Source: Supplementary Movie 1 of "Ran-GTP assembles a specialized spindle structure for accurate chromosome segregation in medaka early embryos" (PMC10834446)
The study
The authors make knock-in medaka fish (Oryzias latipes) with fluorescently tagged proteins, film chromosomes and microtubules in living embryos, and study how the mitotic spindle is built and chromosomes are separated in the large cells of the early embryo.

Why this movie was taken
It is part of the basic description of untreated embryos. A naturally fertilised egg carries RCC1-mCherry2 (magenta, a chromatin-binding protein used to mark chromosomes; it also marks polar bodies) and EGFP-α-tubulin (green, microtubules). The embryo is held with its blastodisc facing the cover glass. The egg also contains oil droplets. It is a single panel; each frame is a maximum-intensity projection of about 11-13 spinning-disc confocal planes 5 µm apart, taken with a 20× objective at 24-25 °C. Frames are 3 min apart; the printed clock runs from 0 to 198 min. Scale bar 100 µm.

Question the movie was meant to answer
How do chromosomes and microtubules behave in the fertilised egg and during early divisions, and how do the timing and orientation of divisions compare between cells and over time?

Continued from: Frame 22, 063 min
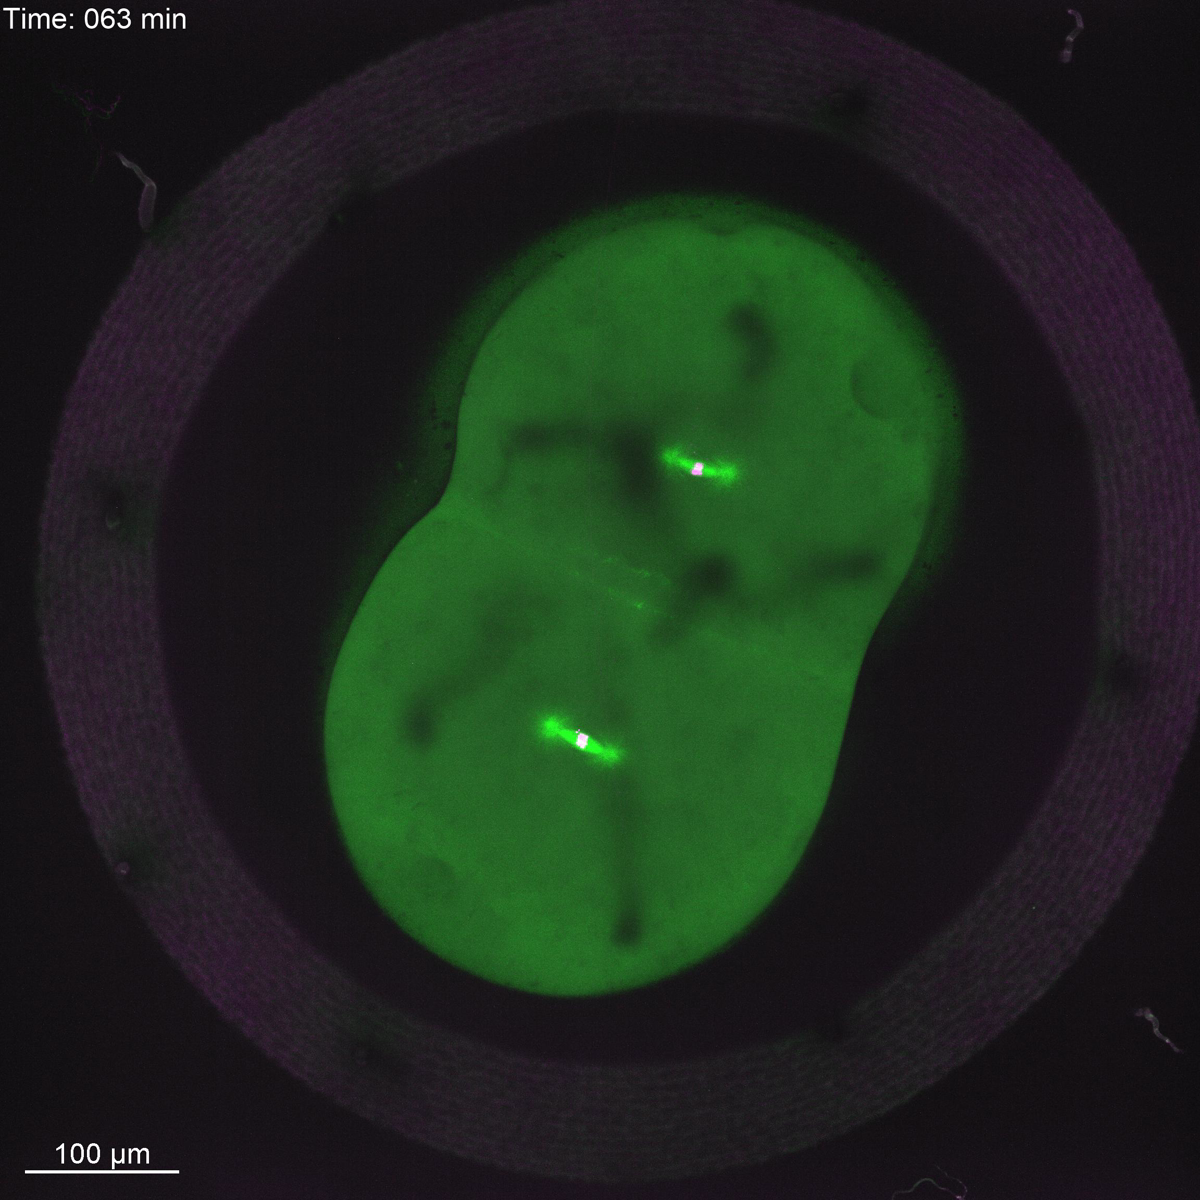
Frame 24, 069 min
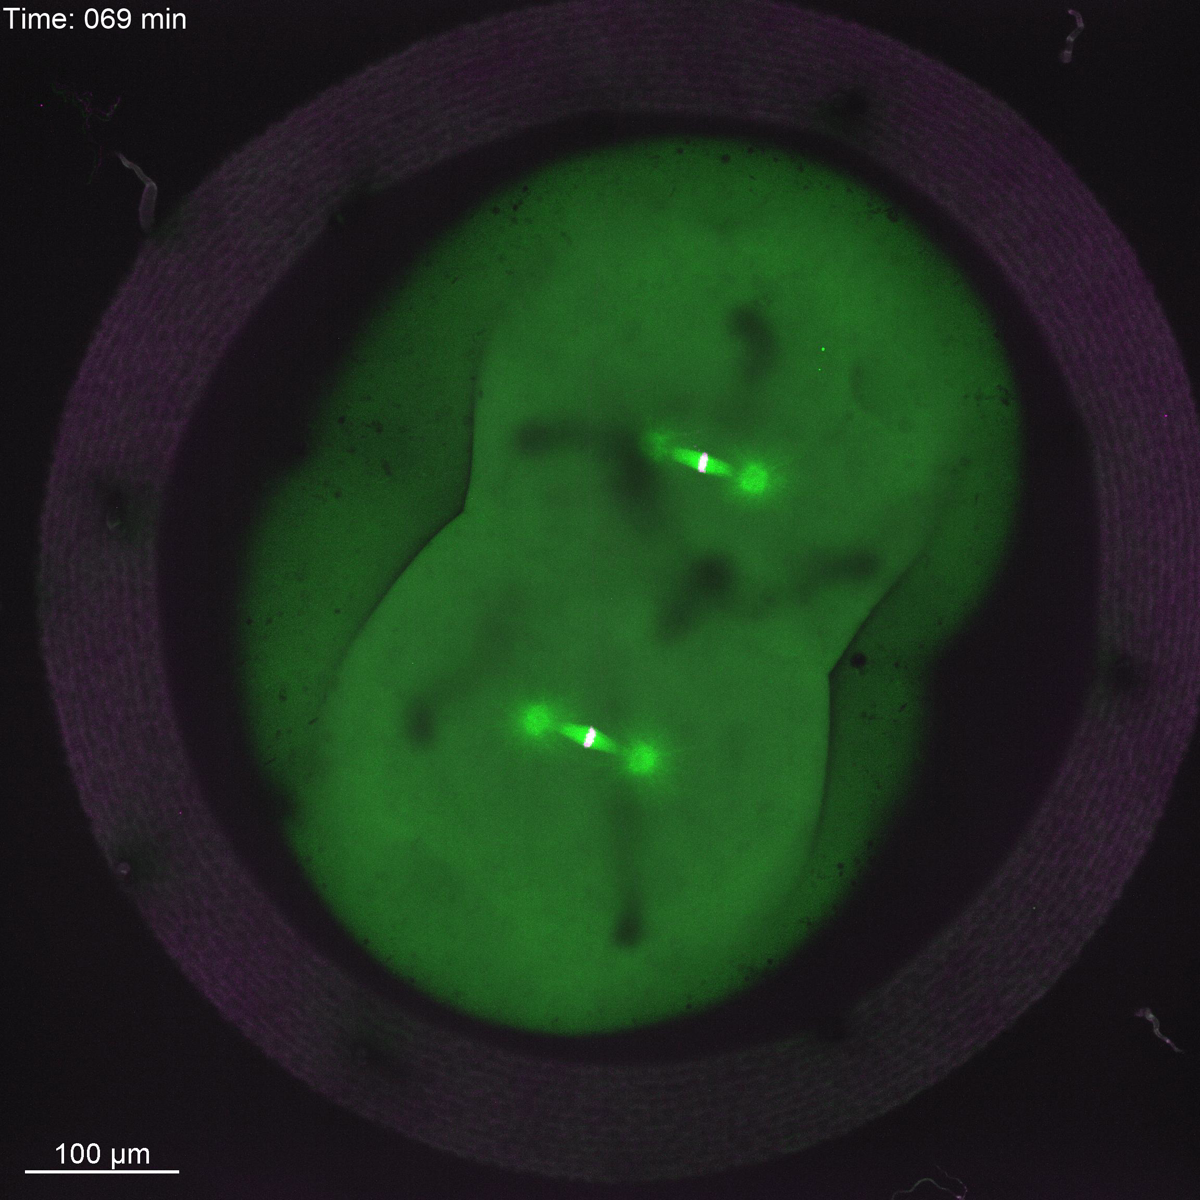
Both blastomeres stay in their second mitosis in step: they complete chromosome alignment but have not separated sisters. RCC1-mCherry2 sharpens from a blocky mass into a thin plate across each spindle by 66-69 min.

The EGFP-α-tubulin foci move apart in both cells, from about 40 µm to 52-62 and now 70-79 µm. The brightest spindle fibres span only about 40-45 µm, so the asters now sit beyond their tapered ends, joined by fainter tubulin, as they did before the first anaphase. The asters also enlarge into fuzzy balls with radiating fibres. Probably astral pulling or pushing moves the centrosomes outward while the spindle keeps its own length, perhaps on the verge of anaphase. Orientation holds nearly parallel to the first furrow.

The last furrow tubulin lines vanish. Thin peripheral cytoplasm spreads back into view, so it had not simply been absorbed into the blastomeres; the cap may be flattening as mitotic cortical tension changes, though a shift in imaged depth could contribute.

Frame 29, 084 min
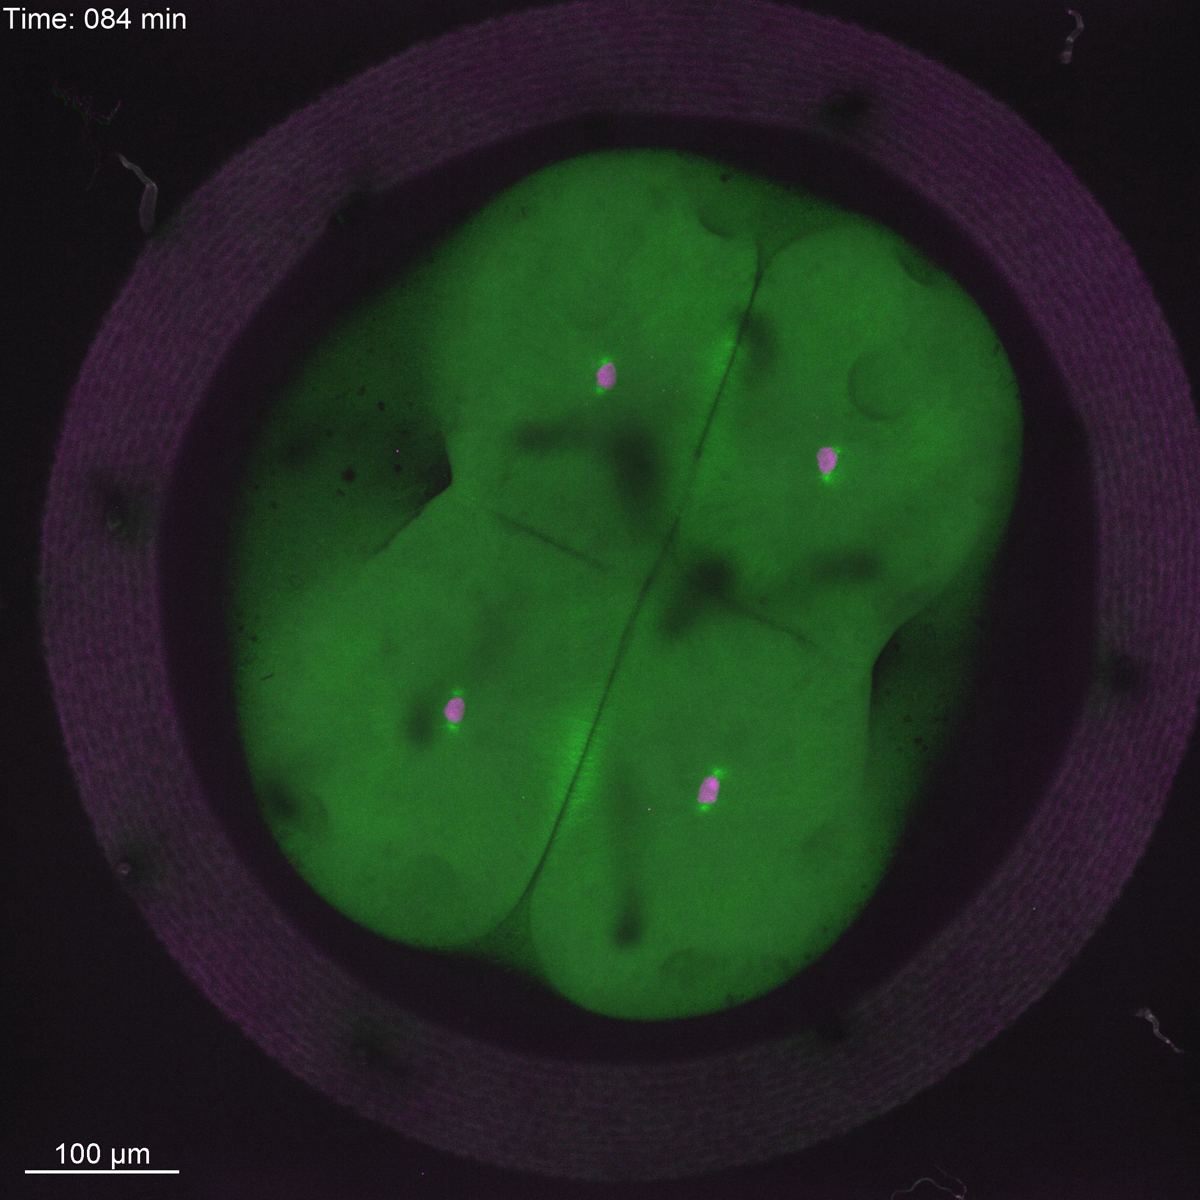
The two blastomeres finish their second mitosis in step and cleave into four cells, already organised for a third division. Sister chromosomes part by 72 min, about 36 min after the first anaphase was seen, confirming that the cells were on the verge of it. RCC1-mCherry2 masses separate from 31-34 µm to 53-58 at 75 min, 116-128 at 78 and 154-174 now. Their peak of about 20 µm/min exceeds the first division's. Chromatin points poleward at 75 min, fitting strong traction from spindle or astral microtubules, then rounds and swells as nuclei re-form.

The bright spindles and compact asters dissolve. EGFP-α-tubulin then fringes the midplanes, where a continuous furrow appears by 81 min across both cells, crossing the first. By 84 min it notches the cap's edge as the cells round up.

Paired tubulin foci, on each nucleus's poleward side at 78 min, now flank it roughly parallel to the new furrow. This predicts third spindles turned about 90° again, probably giving two rows of four cells.

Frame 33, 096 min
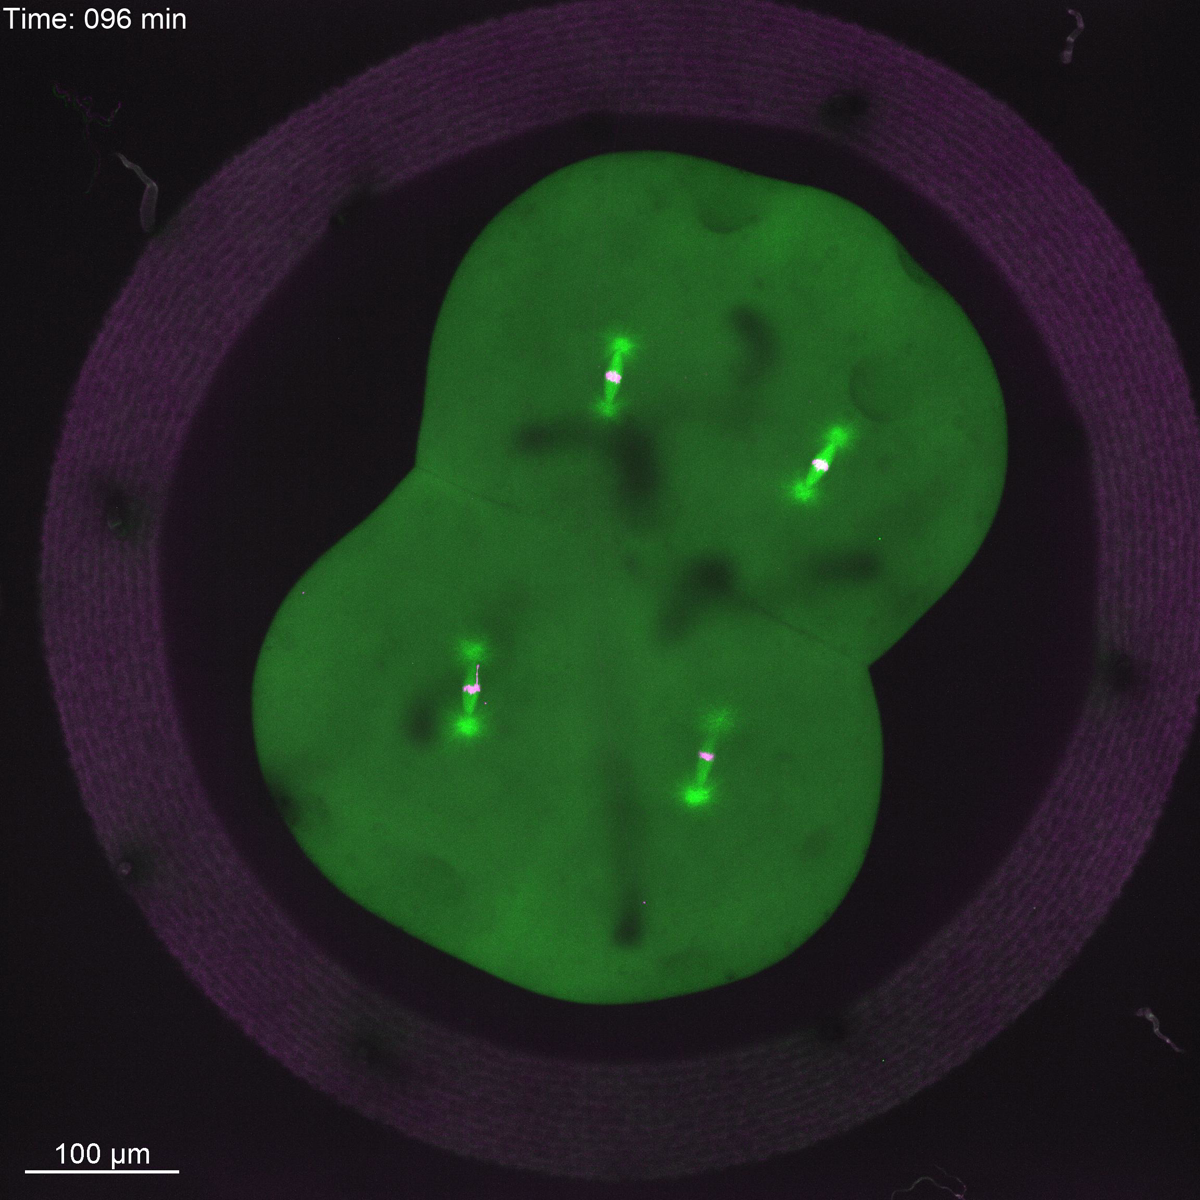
All four blastomeres enter their third mitosis in step and line up their chromosomes. RCC1-mCherry2 nuclei swell slightly until 90 min and become granular and more compact by 93, a little further along in the two daughters of one first-cleavage blastomere (about 10 against 12-13 µm). All now form thin plates, about 30 min after the second-division plates. EGFP-α-tubulin spindles span about 40-52 µm between asters, similar to the first two when they had just formed, and none shows clear sister separation. All lie within about 15° of the second furrow, confirming the predicted turn. In one cell, a RCC1-mCherry2 strand about 14 µm long reaches from the plate toward a pole, probably an unaligned chromosome or stretched arm; its fate is still open.

The furrow's tubulin fringes shift outward from mid-length toward the rim by 90-93 min, then fade, as the maturing furrow array of zebrafish moves distally and disassembles (PMC2686166). The second furrow's notches deepen until 90 min and flatten as cells enter mitosis, repeating the earlier rounding-then-adhesion rhythm, while the first furrow's notches persist. Thin peripheral cytoplasm again leaves view.

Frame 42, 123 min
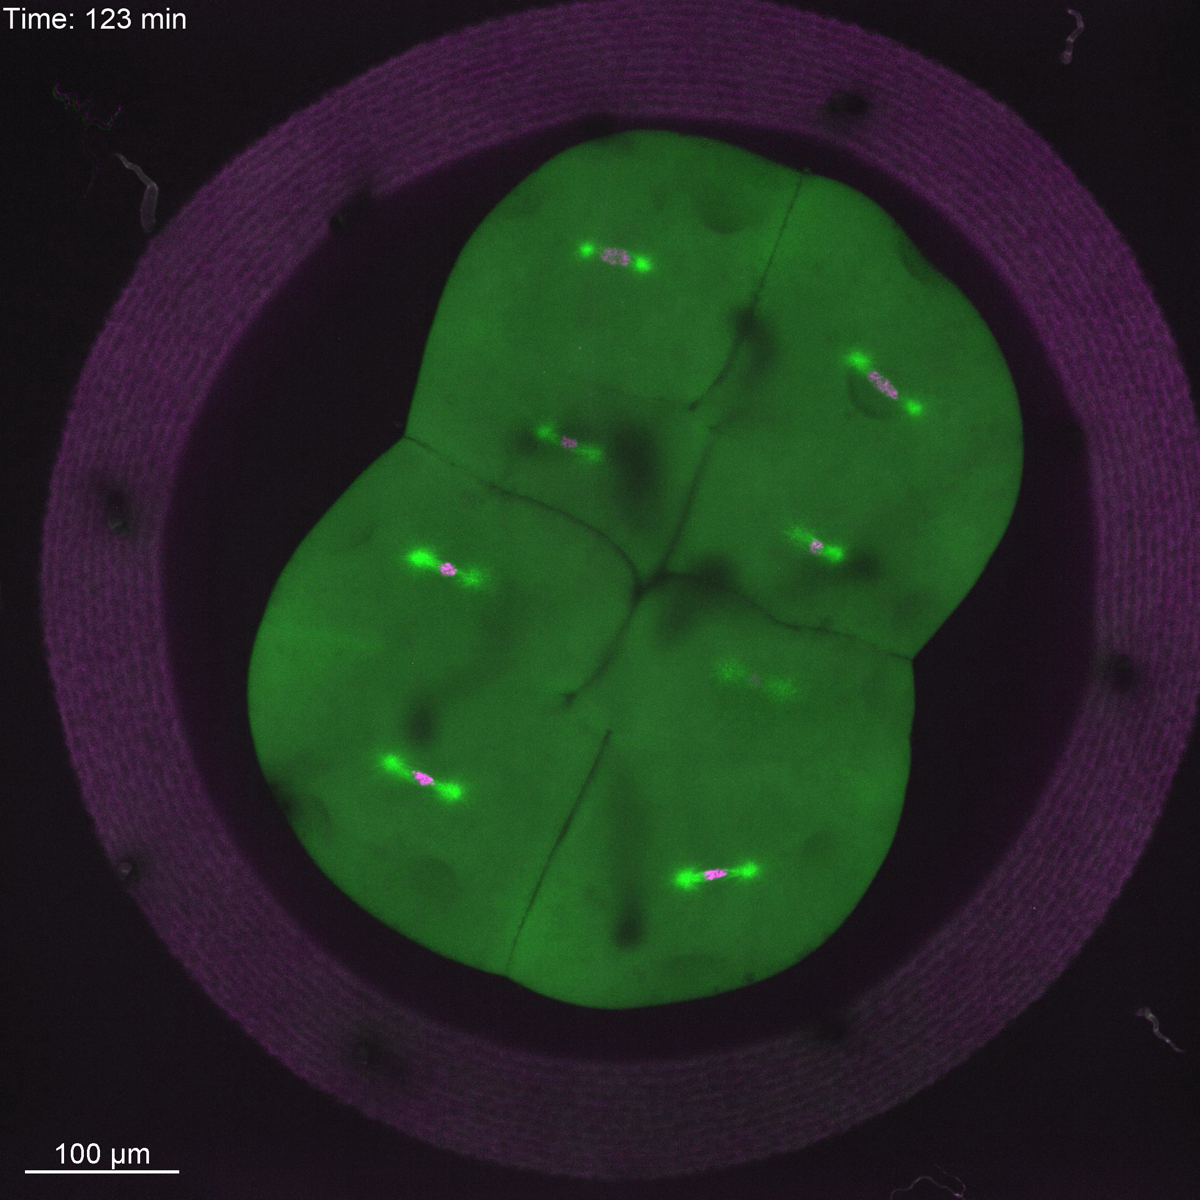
The four blastomeres divide in step into eight, giving the predicted two rows of four, and all eight now enter a fourth mitosis. By 99 min the EGFP-α-tubulin asters again move out, to 54-66 µm apart. By 102 min sister chromatin has parted, with no strand left outside the cleanly separated masses in the cell that had one. Separation is about 17 µm in the two daughters of one first-cleavage blastomere and 23-25 in the other two, then about 45 against 51-53 µm at 105 min and 90-98 at 108, peaking near 15 µm/min, slower than in the second division. The steady gap suggests that one half of the cap trails by well under a minute. Third furrows appear by 108 min, notch the cap by 114, then flatten as the cells enter mitosis; their tubulin fringes again shift rimward and fade.

Nuclei elongate between opposed tubulin foci by 114 min, foretelling the present spindles, which lie roughly parallel to the third furrows and should give about a four-by-four array.

The same half still lags: RCC1-mCherry2 chromatin is compact in the four inner cells and in the two end cells of the leading half, but broad and granular in the two end cells of the trailing half. The difference therefore runs along the first division axis, rather than simply between inner and end cells.

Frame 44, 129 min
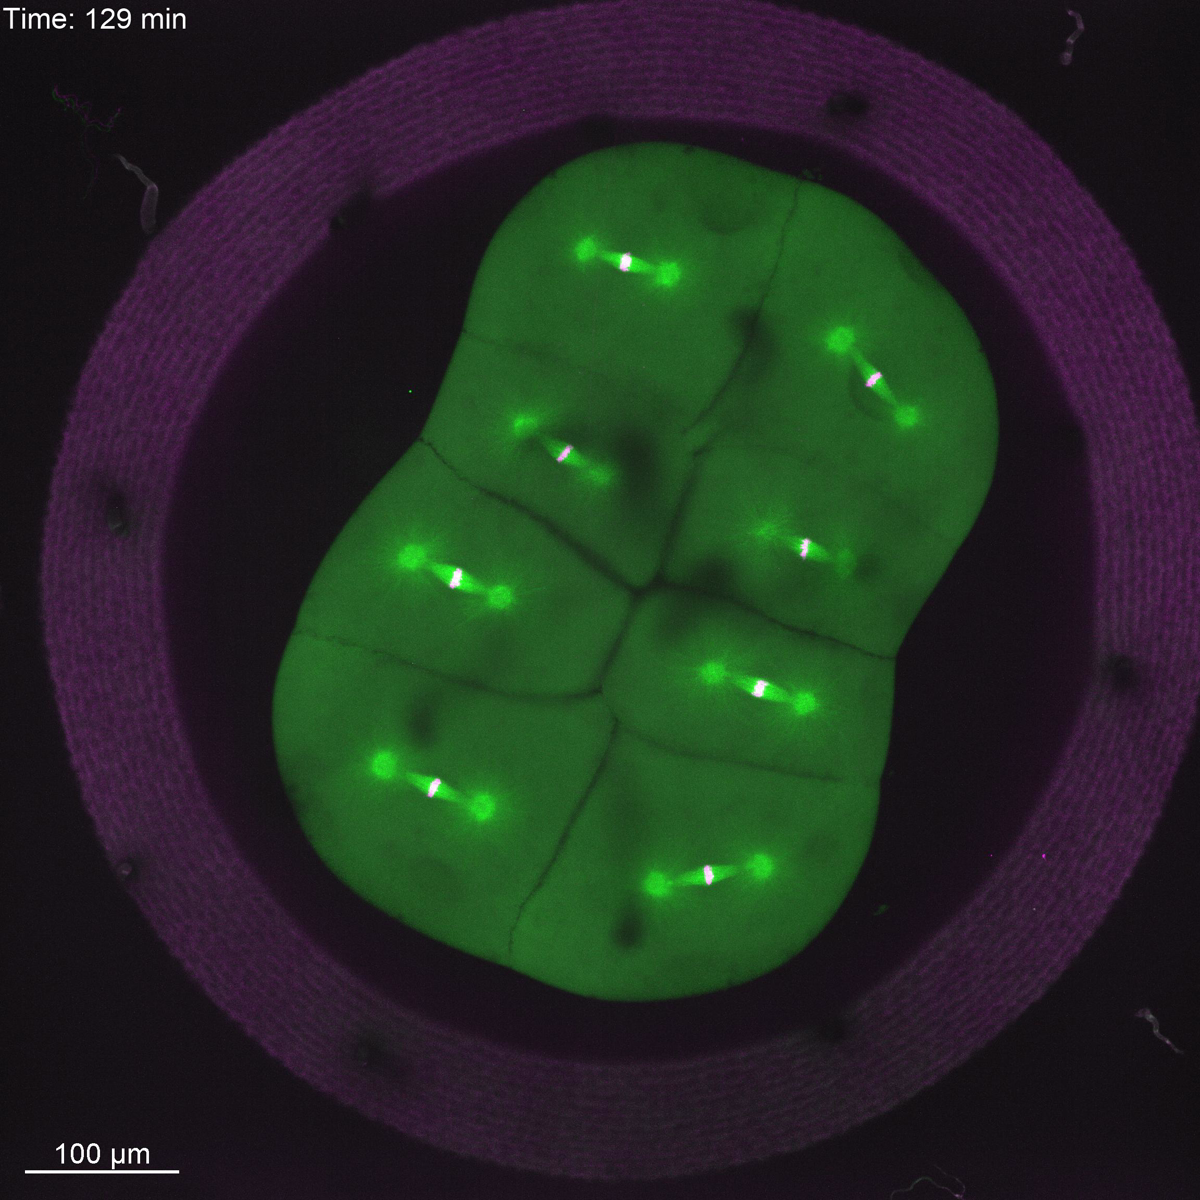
All eight blastomeres align their chromosomes for the fourth mitosis and reach late metaphase almost together. RCC1-mCherry2 forms plates in every cell by 126 min, about 30 min after the third-division plates, including the two end cells that were still broad at 123 min, so their lag is no more than about one frame.

As in the earlier mitoses, the asters grow and move beyond the spindle ends: EGFP-α-tubulin foci separate from about 34-49 to 55-70 µm, while the bright tapered spindles now span roughly 35-40 µm. Astral forces probably draw centrosomes outward while kinetochore attachments keep sisters aligned. No clear separation is visible.

Most spindles stay roughly parallel to the third furrows, but one end-cell spindle at each pole of the cap rotates about 7° further away, so the four-by-four array may be skewed. The cap contracts inward and the third-furrow boundaries reappear as lines, probably as rising cortical tension loosens cell contacts; these divisions have not regressed.

